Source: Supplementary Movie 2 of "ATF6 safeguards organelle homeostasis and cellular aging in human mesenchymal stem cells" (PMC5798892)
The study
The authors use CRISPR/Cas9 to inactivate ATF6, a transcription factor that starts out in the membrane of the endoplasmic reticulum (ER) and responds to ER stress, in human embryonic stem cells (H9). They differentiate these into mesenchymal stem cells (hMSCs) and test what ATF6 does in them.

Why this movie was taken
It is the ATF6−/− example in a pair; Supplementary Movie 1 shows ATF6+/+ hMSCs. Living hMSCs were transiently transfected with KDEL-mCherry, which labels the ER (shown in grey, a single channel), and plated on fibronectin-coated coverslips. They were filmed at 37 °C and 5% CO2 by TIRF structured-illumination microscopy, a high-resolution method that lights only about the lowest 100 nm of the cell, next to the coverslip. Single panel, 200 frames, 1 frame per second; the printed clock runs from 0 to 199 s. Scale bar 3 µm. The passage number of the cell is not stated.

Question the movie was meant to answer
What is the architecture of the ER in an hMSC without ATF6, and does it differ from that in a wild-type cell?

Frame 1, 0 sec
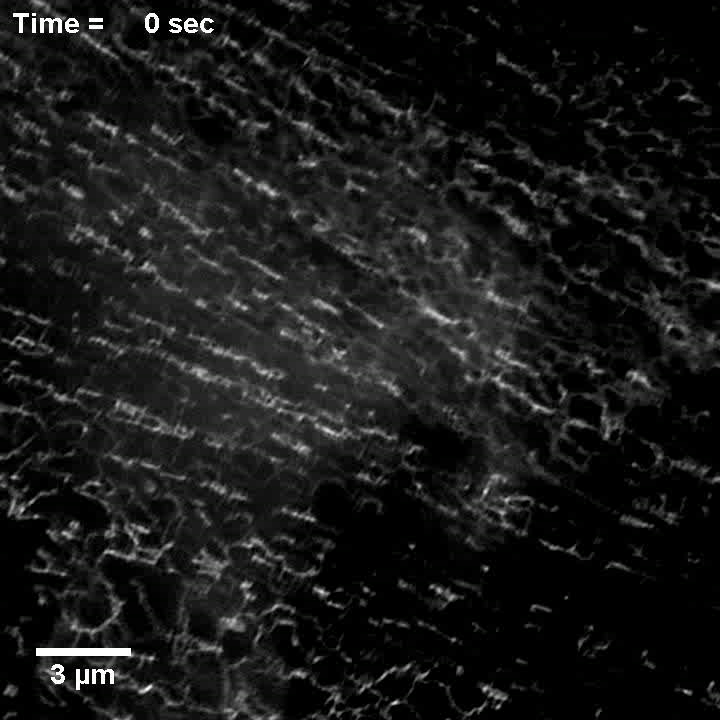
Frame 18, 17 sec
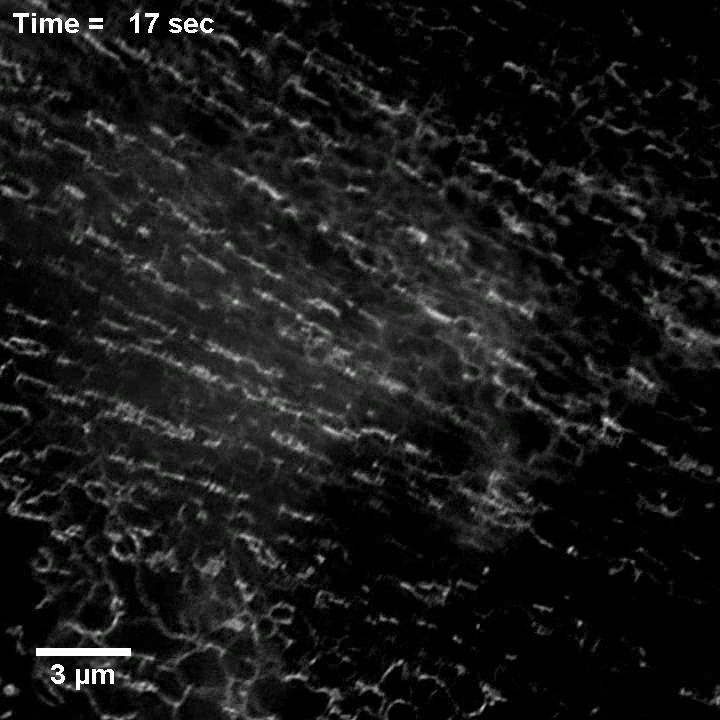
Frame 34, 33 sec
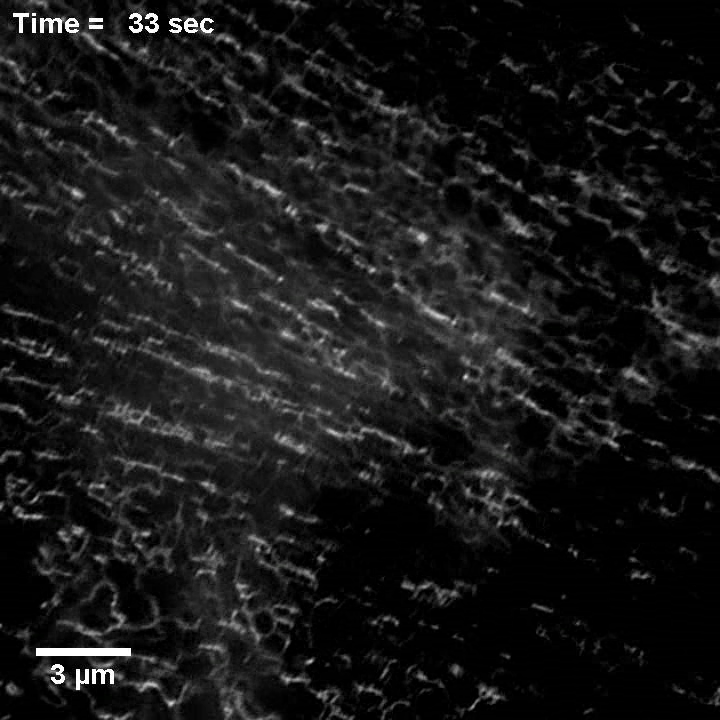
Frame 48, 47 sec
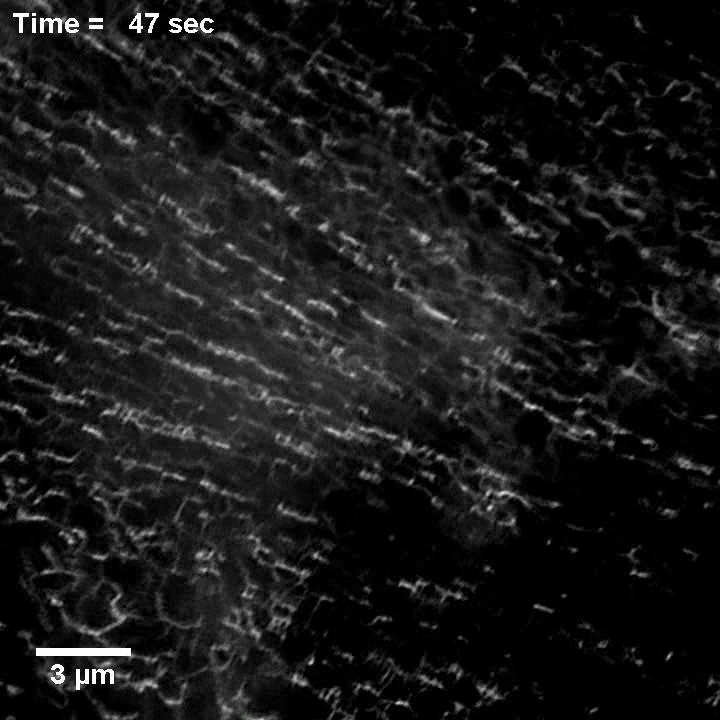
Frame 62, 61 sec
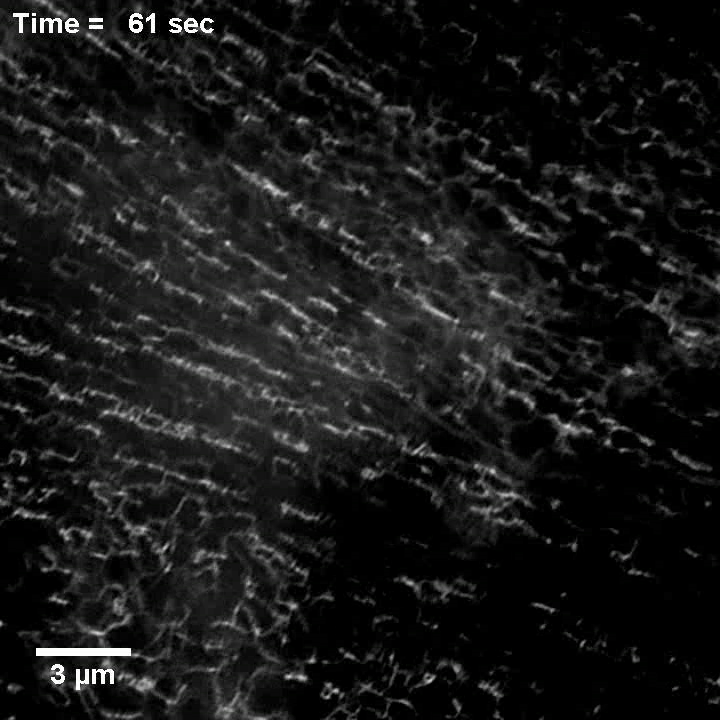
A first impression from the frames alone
One ATF6-null cell keeps both broken, aligned ER and connected polygonal ER, so the defect looks local. Seen: short aligned pieces fill the middle of the cell, while a few micrometres away tubules keep forming closed polygons and three-way junctions through all 200 frames. The change occurs over about one row spacing. Established: polygons require homotypic tubule fusion, which atlastins mediate in other cells. Inference: both regions share one cytoplasm and one genotype, so a cell-wide lack of fusion or ER shaping does not easily explain the rows. Loss of ATF6 may instead act indirectly, by giving the cell more or flatter basal stress fibres, as in a spread or senescent-like cell, that squeeze or lift the ER. This weakens the summary's suggestion of too little fusion.

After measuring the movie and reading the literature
ER rows and looser net share one cell
In the one filmed stem cell lacking ATF6, parallel, slowly changing rows of endoplasmic reticulum lie beside a disordered, faster-changing patch, but the patch is not measurably better connected than the rows, so the movie does not show that the network defect is only local.

The missing tests come first. The first reader proposed that stress fibres, rather than poor tubule fusion, break the endoplasmic reticulum (ER) locally in a cell without ATF6. That needs actin imaged with ER, a deeper section and a fibre-disrupting treatment. None exists here. The paper's one F-actin panel, one field per genotype, shows no clear excess of fibres in null cells.

The two textures are real in the 1 null cell filmed. Rows fill its centre and a disordered patch the lower left for all 200 frames. Orientation coherence is 0.31 and 0.15, changing over about 1-1.5 µm, or one to two row spacings. The rows also change more slowly: pattern correlation at 60 s is 0.67 / 0.62 against 0.32. Across this cell alignment and persistence correlate (rho 0.71), although haze does too (0.55). In the other three cells the correlation is positive but weak (0.37-0.43), and the wild-type aligned window persists less than its isotropic periphery (0.35 against 0.44).

The central contrast, broken beside connected, failed. A first skeleton supported it, but its patch window held the scale bar and it lost tubules under haze. Corrected, piece length, junctions and loops are alike (2.8 and 2.5 µm; 1.25 and 1.19 junctions per µm²). At matched density the patch scores 2.6-2.9 µm, the rows 3.9-4.3 and the wild-type periphery 13.5. Polygons show that fusion is not abolished, but a partial, cell-wide shortage stays possible. Against that shortage, junctions per tubule length are not lower in the null cell (1.27 against 1.14 in wild type).

My best account, about 50%, is that ER lies along stable parallel tracks, perhaps grooves between ventral stress fibres, with crossing tubules leaving the 100-nm section. SIM has shown fibroblast ER wrapped round immobile ventral fibres, the nearest known result. What is left as new is small: slower change where ER is aligned, in one ATF6-null cell.

The paper partly contains the observation. Fig. 3a appears to show this field, patch included, zoomed on rows. Methods call a cell abnormal when over 60% of its ER area is unbranched, which presumes mixed cells. Of 49 wild-type cells 22.5% are abnormal, against 62.2% of 45 null cells, so the pattern is not specific to the genotype. The useful residue is a caution about a binary score; the cause is untested.

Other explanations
1. Cell-wide reduction in branching or fusion, with cytoskeletal alignment on top (about 30%; can be true together with the best explanation). FOR: flank no better connected than rows, both below the one wild-type periphery (2.6-4.3 against 13.5 µm); lower ER density than the wild-type centre (1.8 against 2.6-3.0 µm/µm² at the loose threshold). AGAINST: polygons and junctions are present; junctions per µm of tubule are not lower in the null cell (median 1.27, against 1.14 wild type, 1.41 mock, 0.92 sh-FOS); ATL-inhibited tubules are long and follow microtubules. 
2. Optical section only: flank flat, rows bulging (about 12%). FOR: haze 29.7 against 8.6. AGAINST: alignment remains after haze removal; the haze-free upper right is aligned and persistent. 
3. Two overlapping transfected cells (about 5%). No membrane marker; no dark border, and faint tubules appear to cross the boundary. 
4. SIM or compression artefact (about 3%). It may explain regular rungs, not persistent rows.

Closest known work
Nearest, opened: PMC9120458. SIM of fibroblasts shows ventral ER wrapping immobile ventral stress fibres, with minor displacements, dependent on Climp-63. Same: ER arranged along stable basal structures. Differs: near the nucleus, actin co-imaged, no ATF6. Left as new: only that, in 1 ATF6-null cell, ER alignment and slower change vary together. 
PMC5021524 (opened): ATL inhibition or excess Rtn gives long unbranched, microtubule-aligned tubules and fragments; stable short-piece rows are not described in the passages read. 
PMC6628656 (abstract only): ATL deletion gives long unbranched tubules. 
PMC8104865 (opening only): EXT1 and ER shape. 
PMC11431639 (opening only): INF2 variants and ER integrity. 
The searches made found no report of within-cell ER heterogeneity in ATF6-null cells.

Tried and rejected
First skeleton analysis: favoured the reader, rejected because its flank window included scale bar and label and because it scored the dense wild-type net as fragments. Matched density: penalises dense nets (wild-type mid 1.6, mock 1.2 and 1.1 µm at density 1.2), so only the sparse wild-type periphery serves as positive control. 'Alignment lowers branching': rho -0.54, -0.38, -0.52 in wild type, mock and sh-FOS, but 0.08 in the null cell, against a simple alignment explanation of its gaps. Tile p values are inflated by overlap. Fig. S4c neither supports nor excludes more fibres.

